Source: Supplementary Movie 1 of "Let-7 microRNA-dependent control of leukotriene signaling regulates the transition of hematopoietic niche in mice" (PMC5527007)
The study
The authors delete Drosha, an enzyme needed to make microRNAs, in the vascular endothelium of mouse embryos (Drosha fl/fl; Cdh5-Cre+, called cKO), and compare blood and vascular development with control littermates.

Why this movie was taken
It is the control half of a control/cKO pair used to check heart function. It shows a control (Ctr) embryo at embryonic day 11.5; controls in this paper are wild type (Drosha fl/+ or fl/fl without Cre) or heterozygous (Drosha fl/+; Cdh5-Cre+), and which one was filmed is not stated. Single panel that looks like ordinary colour light imaging; no fluorescent marker is mentioned, so the colours are probably those of the tissue itself. No labels, clock or scale bar are visible in the supplied frames; frame interval, magnification and imaging conditions are not given. About half of the file's frames are repeats. Structures are not labelled, so the position of the heart is not indicated.

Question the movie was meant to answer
Is cardiac activity visible in this control embryo and, if so, where, how fast and how regular is it?

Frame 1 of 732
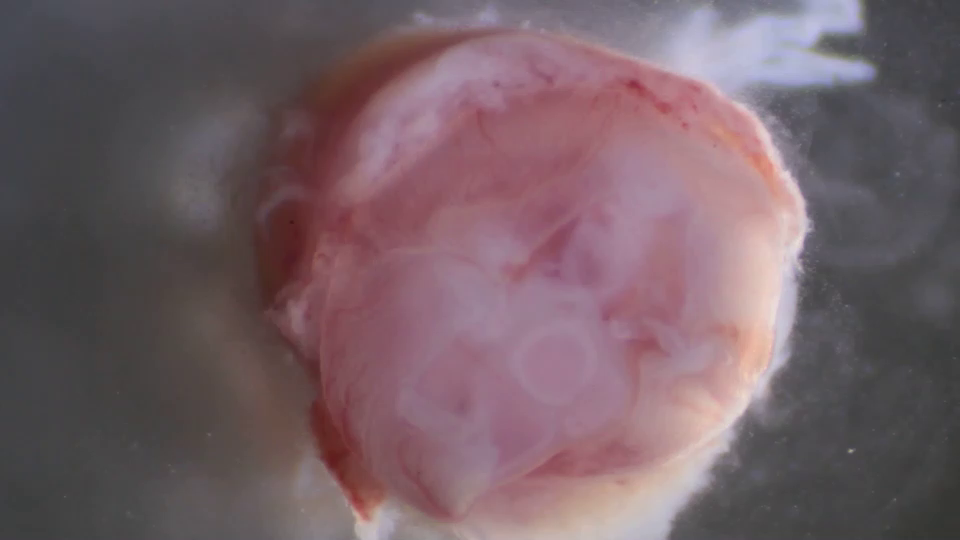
This E11.5 mouse embryo appears to be still inside its membranes: a translucent sheet crossed by fine branching vessels, probably yolk sac or amnion, overlies the body, and a thicker, blood-rich rim with ragged edges is probably remaining yolk sac, placental or decidual tissue. A pale ring within the body may be the developing eye, which would make the surrounding tissue the head, but nothing is labelled, and I cannot place the heart with confidence.

At this stage, from other work, the heart is looped and dividing into four chambers. Pacemaker cells near its inflow trigger calcium-driven contraction, atria before ventricles, pushing blood through the embryo, yolk sac and placenta. Most circulating red cells are still primitive, yolk sac-derived cells, while the fetal liver is expanding definitive blood production from progenitors that arise from haemogenic endothelium.

Deleting Drosha in Cdh5-expressing endothelium could disturb both vessels and that blood lineage, and a failing heart could produce similar defects indirectly. This control provides the reference for heartbeat.

Haemoglobin tints the tissue and fills several vessels, so red cells are present and have been distributed. That does not show present flow: a single frame cannot reveal beating, its rate or its rhythm.

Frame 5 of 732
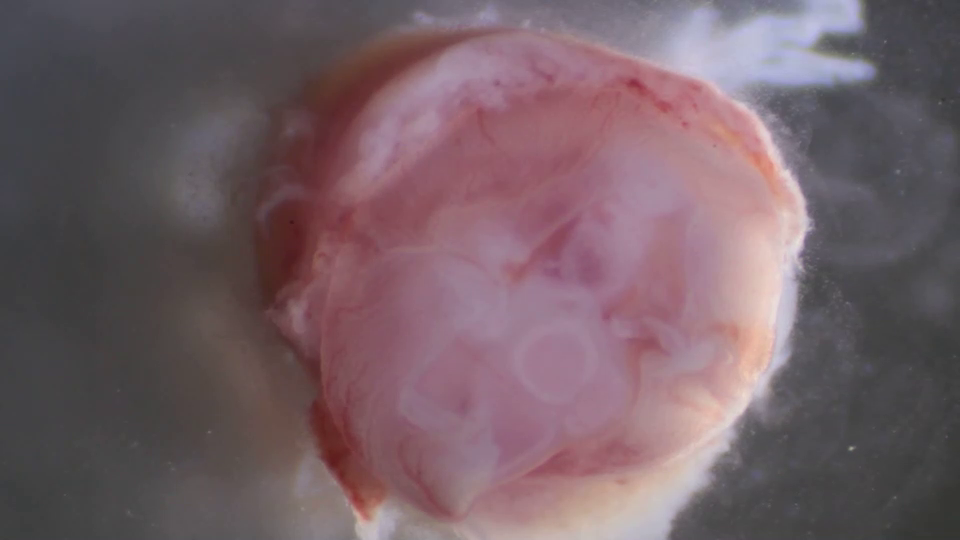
One blood-rich patch deep to the membranes, beside the presumed head, is taking on blood. It darkens steadily from frame 1 to frame 5, while the presumed eye, the neighbouring reddish tissue and the blood-rich rim keep almost the same tone. A general change in clarity would have altered them too, so this is probably a local gain of haemoglobin in the light path.

That makes the patch the best candidate for the heart. A relaxing chamber with a thin embryonic wall would darken like this as venous blood enters it. Liver or a large vein would also be haemoglobin-rich, but liver should not change on this time scale.

No contraction is visible yet. In other work, warmed isolated E12.5 hearts beat about 124 times per minute (PMC3229565), and embryos in utero about 200 to 250 (PMC5709407). With an unknown frame interval and many repeated frames, these few frames may be only a small part of one filling phase.

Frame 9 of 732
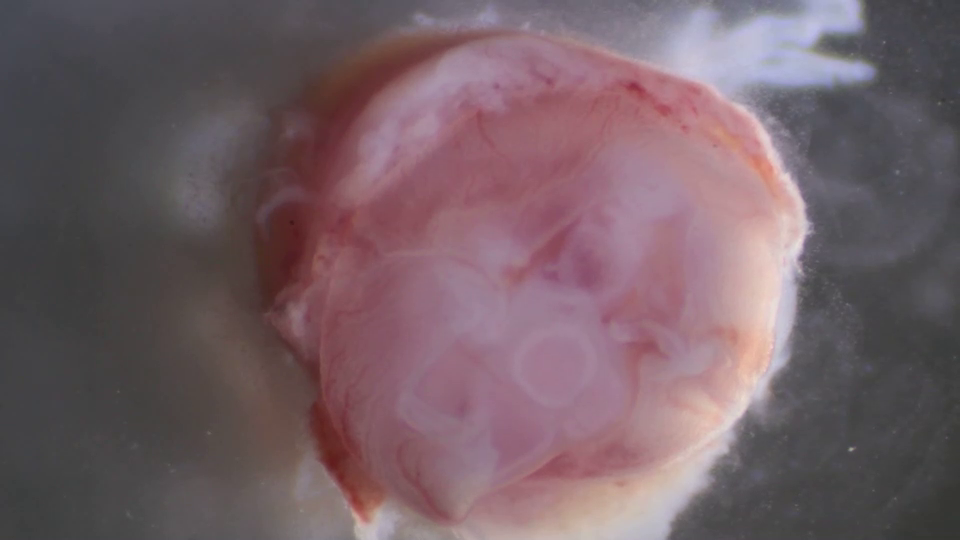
The candidate heart chamber is still filling. Both its upper part and its eye-facing part have become darker than at frame 5, and the dark area has broadened into a rounded patch, while the eye, membrane vessels and blood-rich rim keep their tone and position. The gain is greatest in the eye-facing part, which is why that side stands out as a dense spot.

This is what a relaxed chamber should look like as blood enters it: the wall stretches, the pool deepens, and more haemoglobin lies in the light path. There is no sign of blood being moved out of one part into another, because no part of the patch pales. A large vein swelling with blood could still look similar. A heartbeat would be established if this darkening reversed quickly and then recurred here while the neighbouring vessels stayed steady. Neither rate nor rhythm can be read yet.

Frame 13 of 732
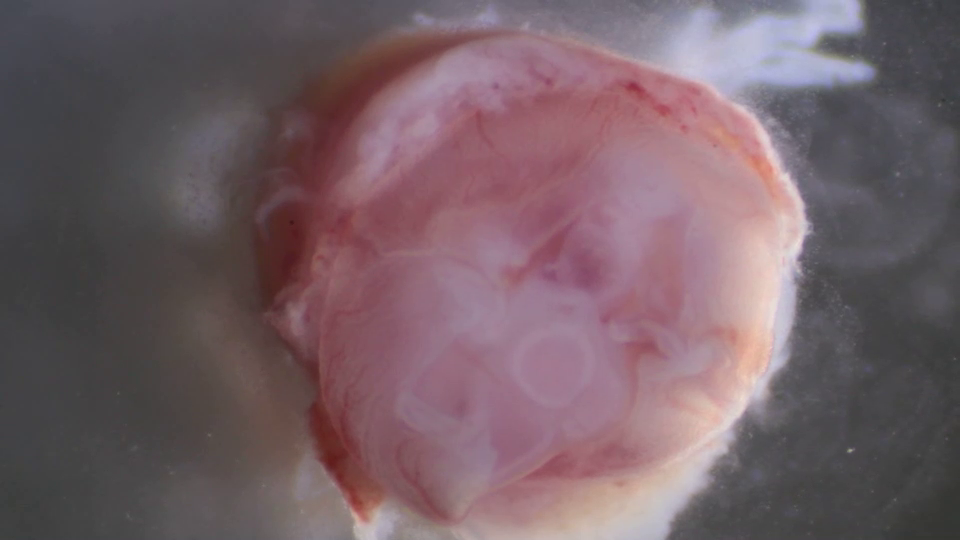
The candidate heart region is again the part of the embryo where blood content seems to change. Its lower, eye-facing part looks somewhat darker and fuller than before, while the presumed eye, the nearby membrane vessels and the blood-rich rim hold position and tone. That local pattern makes whole-embryo drift or a general change in clarity less likely, though the difference is still small and its edges are blurred by overlying tissue.

If this is the heart, a chamber probably is filling: as its muscle relaxes and the thin wall stretches, more haemoglobin lies in the light path and the chamber darkens, then should pale when it contracts. Atrium and ventricle cannot be told apart here, and a large vein receiving a pulse could look similar.

The darkening has not yet reversed, so I see at most part of a cycle, not a completed beat. Neither rate nor regularity can be judged.

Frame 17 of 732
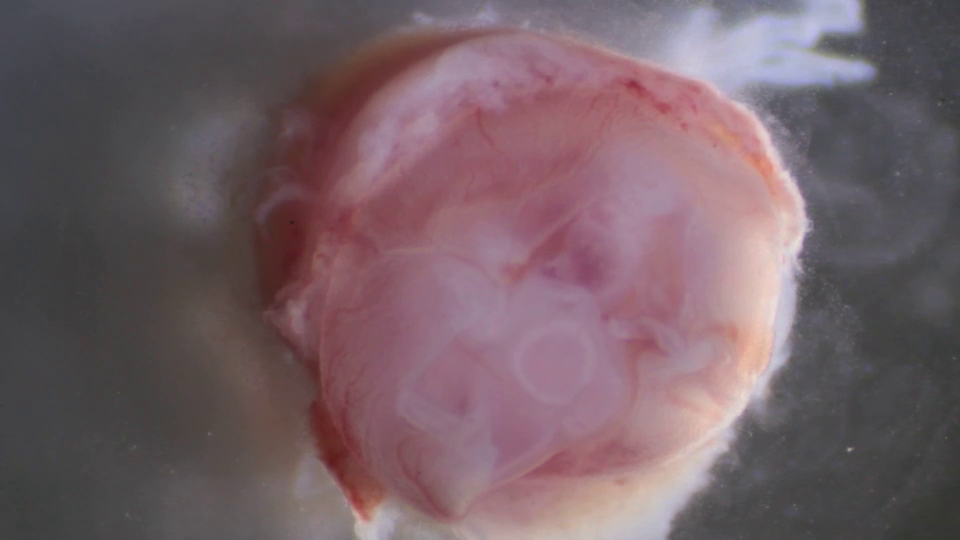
The candidate heart chamber goes on filling. The dark patch beside the presumed eye is deeper and broader than at frame 13, continuing a steady darkening that has run without reversal since frame 1. Over the same frames the eye, the neighbouring reddish tissue and the rim hardly change in tone, so clarity alone cannot account for it.

A one-way, gradual gain of blood at one site fits the diastole of a chamber, with its muscle relaxed and its thin wall being stretched by venous return. It does not fit a chamber wall drawing in around its blood, which should expel haemoglobin and make the patch paler.

The membrane vessels show no pulse. That does not argue against a beating heart, since a small embryonic heart can fill and contract within its pericardial cavity without visibly tugging the rest of the embryo. Only filling has been seen so far, so there is no complete cycle, and rate and rhythm remain unknown.

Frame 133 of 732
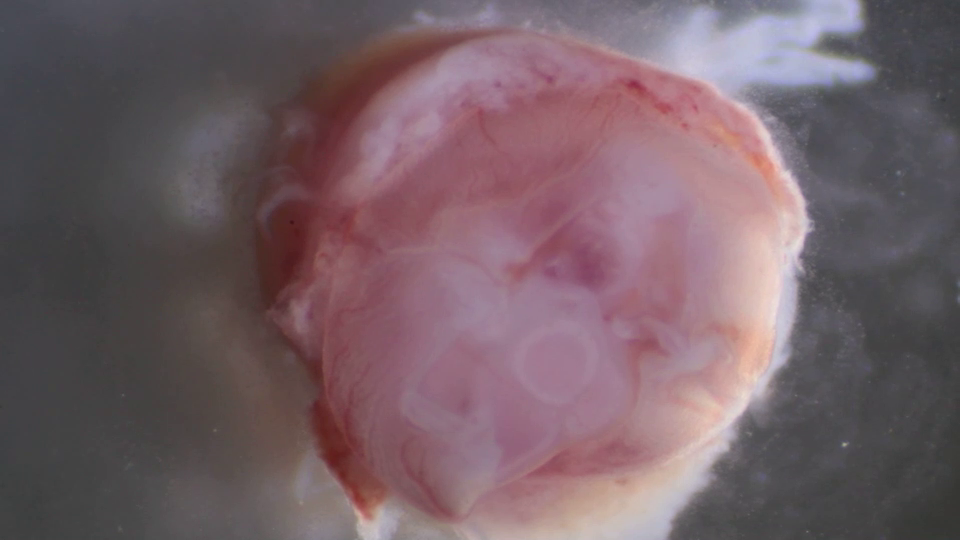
The heart completes a beat, in the expected order of atrium then ventricle. After frame 17 the chamber beside the presumed eye goes on filling. At about frame 66 a second blood-rich patch, across an oblique membrane vessel from the chamber, pales abruptly while the chamber swells and reaches its darkest. About 10 frames later the chamber itself blanches within about five frames, leaving a pale, drawn-in lobe until roughly frame 101. It then refills gradually and is dark again by frame 133.

The first patch is therefore probably an atrium, whose contraction tops up the filling chamber, and the chamber a ventricle in systole. The lag between them would reflect slow conduction through the atrioventricular canal, which in other work gives the atria time to finish filling the ventricles (PMC3572393).

Small position differences of the head are mostly a rocking of the whole preparation about every 16 to 17 frames, shared by the rim and bath particles. With one beat seen, regularity cannot be judged.

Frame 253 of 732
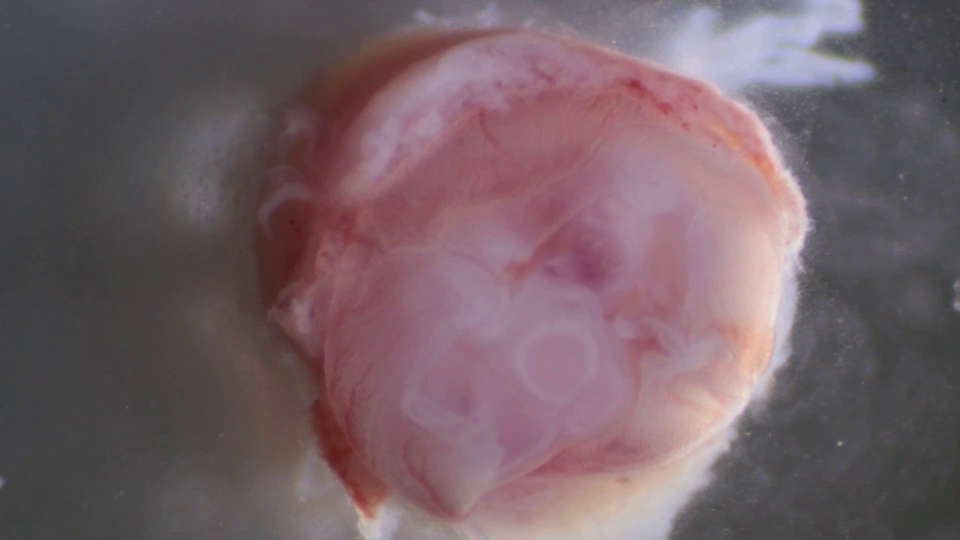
The heart beats once more between frames 133 and 253, by the same sequence. The presumed atrium pales at about frame 164 as the presumed ventricle makes a last step of filling. The ventricle then blanches at about frame 174, some 99 frames after its previous emptying. It stays pale until roughly frame 200 and refills over the next tens of frames. At frame 253 it is late in diastole, broad and dark, much as at frame 133.

The ventricle fills in two stages. A slow passive phase supplies most of the darkening, with the muscle relaxed, and atrial contraction then adds a short final step. Emptying is several times faster than refilling, as expected when active muscle expels the blood and lower-pressure venous return restores it.

The return to a similar depth of tone suggests that similar volumes leave and return, although tone is not a calibrated volume. The membrane vessels stay filled, and I see no new bleeding. Particles drift and sway in the bath, but that sway is faster than the beat.

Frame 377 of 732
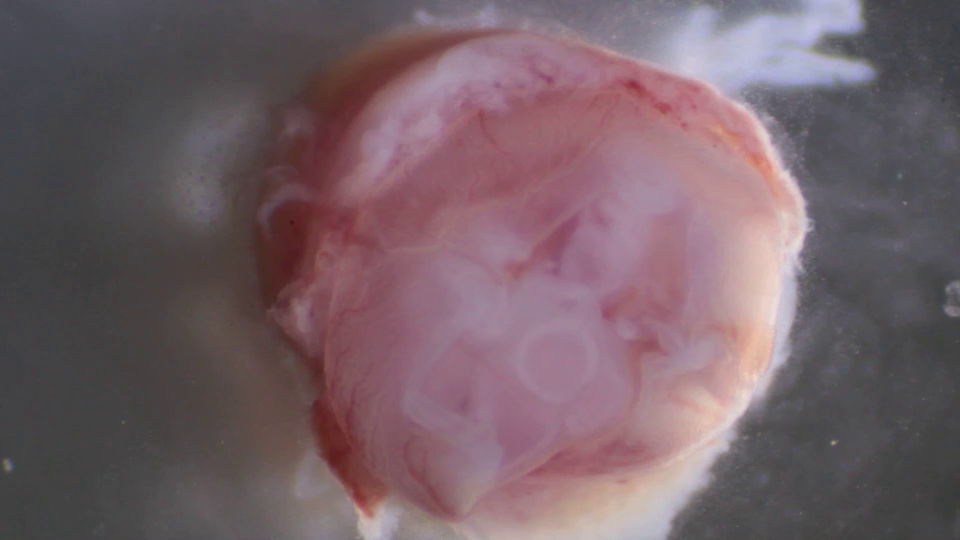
The ventricle is nearing the end of systole, still emptied, after the second of two beats in this interval. It blanched at about frames 267 and 353, each time about 10 frames after the presumed atrium paled and topped it up. The intervals are about 93 and 85 frames, so the heart is beating repeatedly and somewhat faster than before.

Between those beats the chamber refilled fully, which rules out lasting drainage. At frame 377 it is a pale, rounded lobe, drawn in as its muscle squeezes haemoglobin out of the light path. As its margin retracts, the narrow dark wedge along the oblique membrane vessel and the reddish tissue on the other side become better exposed. Their appearance is therefore partly set by the moving wall and need not mean that they are filling.

The presumed atrium, paler just before each ventricular emptying, has been darkening again since about frame 357, so it takes in blood while the ventricle is contracted. The ventricle has stayed pale from about frame 357 and is only now at the point of refilling.

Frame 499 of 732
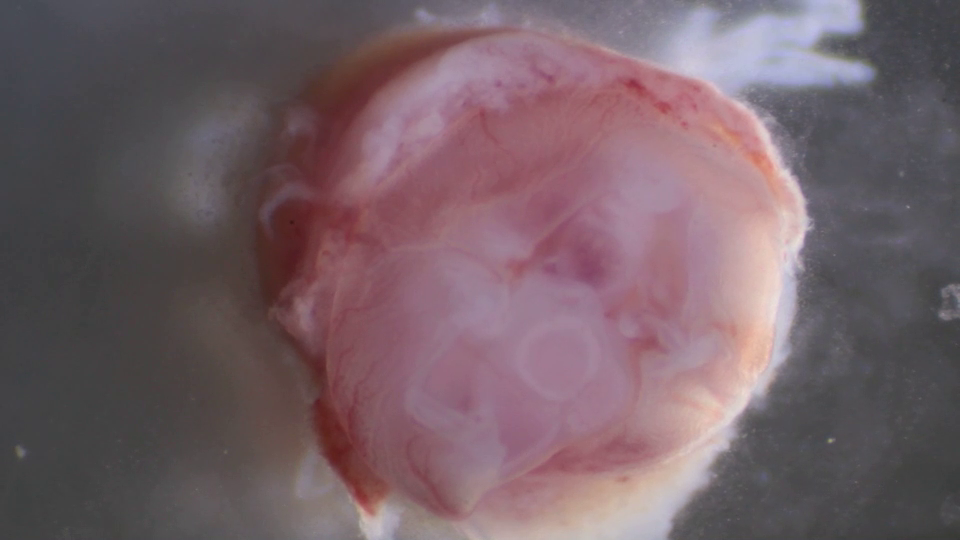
The ventricle is in diastole, refilling after another beat. It refilled from about frame 379, the presumed atrium paled at about frame 430 and topped it up, and the ventricle blanched at about frame 441, 88 frames after the previous emptying. From about frame 467 blood has been returning. The chamber is only partly filled at frame 483 and still deepening at frame 499, so this is the slow, passive part of filling rather than a chamber held full.

As the chamber expands it covers the margin of the neighbouring wedge, which then looks less distinct. This is better explained by the moving ventricular wall than by blood passing out of the wedge. The second site that changes in the right order is the blood-rich patch across the oblique membrane vessel, probably an atrium, which empties into the ventricle just before each contraction.

The pale spell lasted about 22 frames, close to that of earlier beats. The muscle therefore holds its contraction for about a quarter of each cycle, and there is no pause beyond the ordinary filling time.

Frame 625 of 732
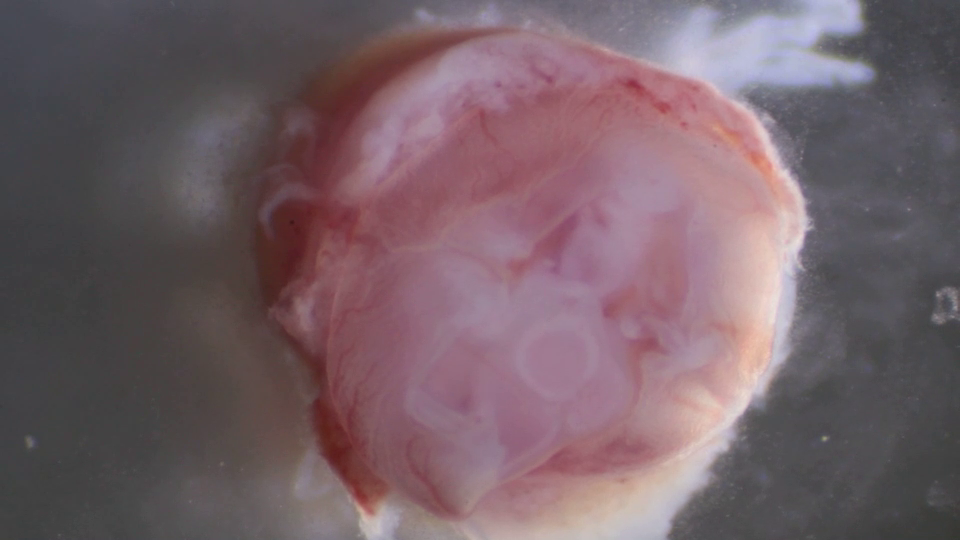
The ventricle is contracted again, in the second of two beats since frame 499. It emptied at about frames 525 and 605, and each time the presumed atrium had paled about 10 frames earlier. The intervals are about 85 and 79 frames, so the beat continues to quicken slightly. Counting from the start, seven ventricular emptyings have now followed seven atrial ones, with none dropped and no change in the lag. That one-to-one coupling argues for a working conduction path from pacemaker and atrium to ventricle, although electrical activity itself is not seen.

At frames 609 to 625 the chamber is a pale, drawn-in lobe of nearly constant tone. This is one sustained contraction, lasting about as long as in earlier beats, not a pause. The wedge and reddish tissue at its margins are again better exposed as the wall retracts.

With the site, the order of chambers and the cycle now repeated many times, heartbeat is shown. Its cycle is known in frames but cannot be turned into beats per minute without the frame interval.

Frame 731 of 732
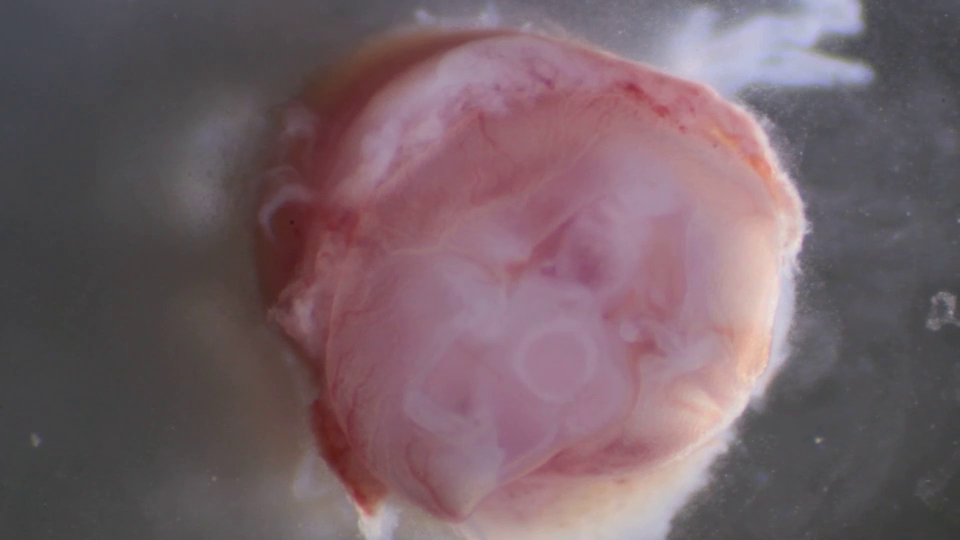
The heart makes one more full beat and is then caught refilling. The ventricle filled from about frame 633, the presumed atrium paled at about frame 680, and the ventricle emptied at about frame 690, 86 frames after its previous contraction. It stays pale to about frame 717. From about frame 719 blood gathers at its eye-facing side, and by frame 731 it forms a dense, rounded pool that is still well short of full. This is relaxation: the muscle lets go and venous blood begins to stretch the thin wall.

Filling starts in the same eye-facing part as in frames 1 to 13, so each beat passes through similar shapes.

Over the movie the ventricle empties eight times, at intervals of 79 to 99 frames, averaging about 88. The rhythm is fairly regular: the intervals vary by about 7%, mostly because they shorten from about 99 frames at first to about 80 to 86 near the end. Every ventricular emptying follows an atrial one by about 10 frames. This control's heart is therefore active and coordinated; only its rate in real time is missing.

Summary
This control embryo has a coordinated, repeatedly beating heart. A chamber beside the presumed eye, probably a ventricle, fills with haemoglobin-rich blood, contracts and refills in place. It empties eight times, at about frames 76, 175, 267, 353, 441, 525, 605 and 690. About 10 frames before each emptying, a second blood-rich patch across an oblique membrane vessel, probably an atrium, pales as the ventricle makes a final step of filling.

Each ventricular emptying takes about five frames. The chamber then stays pale for 22 to 24 frames and refills slowly, as expected of active expulsion followed by passive venous return. The neighbouring wedge does not simply fill in opposition; the retracting ventricular wall mostly uncovers its edge.

The whole preparation, including rim, embryo and bath particles, also sways every 16 to 17 frames from the start. This is about five times faster than the beat and keeps no fixed relation to it, so it is probably vibration or fluid motion, not the heartbeat. Membrane vessels stay blood-filled, with no pulsation detected at the beat frequency, and I see no new bleeding.

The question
Yes, cardiac activity is visible. The site is the deep, blood-rich region beside the presumed eye. It is not labelled, but the repeated atrium-then-ventricle sequence identifies it as heart; left and right chambers cannot be told apart.

The cycle averages about 88 file frames (range 79 to 99, seven intervals). It is fairly regular, varying by about 7%, with intervals mostly shortening from 99 frames to about 80 to 86. No beat is dropped, and atrial and ventricular contractions are coupled one to one.

Without a frame interval, a true rate cannot be given. If the file played in real time at 25 to 30 frames per second, this would be roughly 17 to 20 beats per minute, far below the 200 to 250 reported in utero (PMC5709407) or about 124 in warmed isolated E12.5 hearts (PMC3229565). Cooling or low oxygen after dissection, or slowed playback, could account for the gap.

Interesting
1. The lag between atrium and ventricle stays near 10 frames while the cycle shortens from 99 to 79. This suggests that the quickening comes mainly from the filling time, perhaps by faster pacemaker firing as the embryo warms. My confidence is high in the constant lag, to within about two frames, and low in the cause. Filming at known frame times while changing bath temperature would test it.

2. Atrial contraction supplies roughly a fifth of the ventricle's darkening, and passive filling most of the rest. My confidence is moderate, because tone is not volume and the wall also moves. Three-dimensional imaging of chamber volume, or labelled red cells, would measure the atrial share.

3. Membrane vessels show no pulse although the ventricle empties strongly. Compliant or high-resistance vessels may damp it, or flow there may have slowed after dissection. My confidence is low, because flow is not resolved here. High-speed tracking of red cells in these vessels, in warmed controls and cKO embryos, would distinguish these.

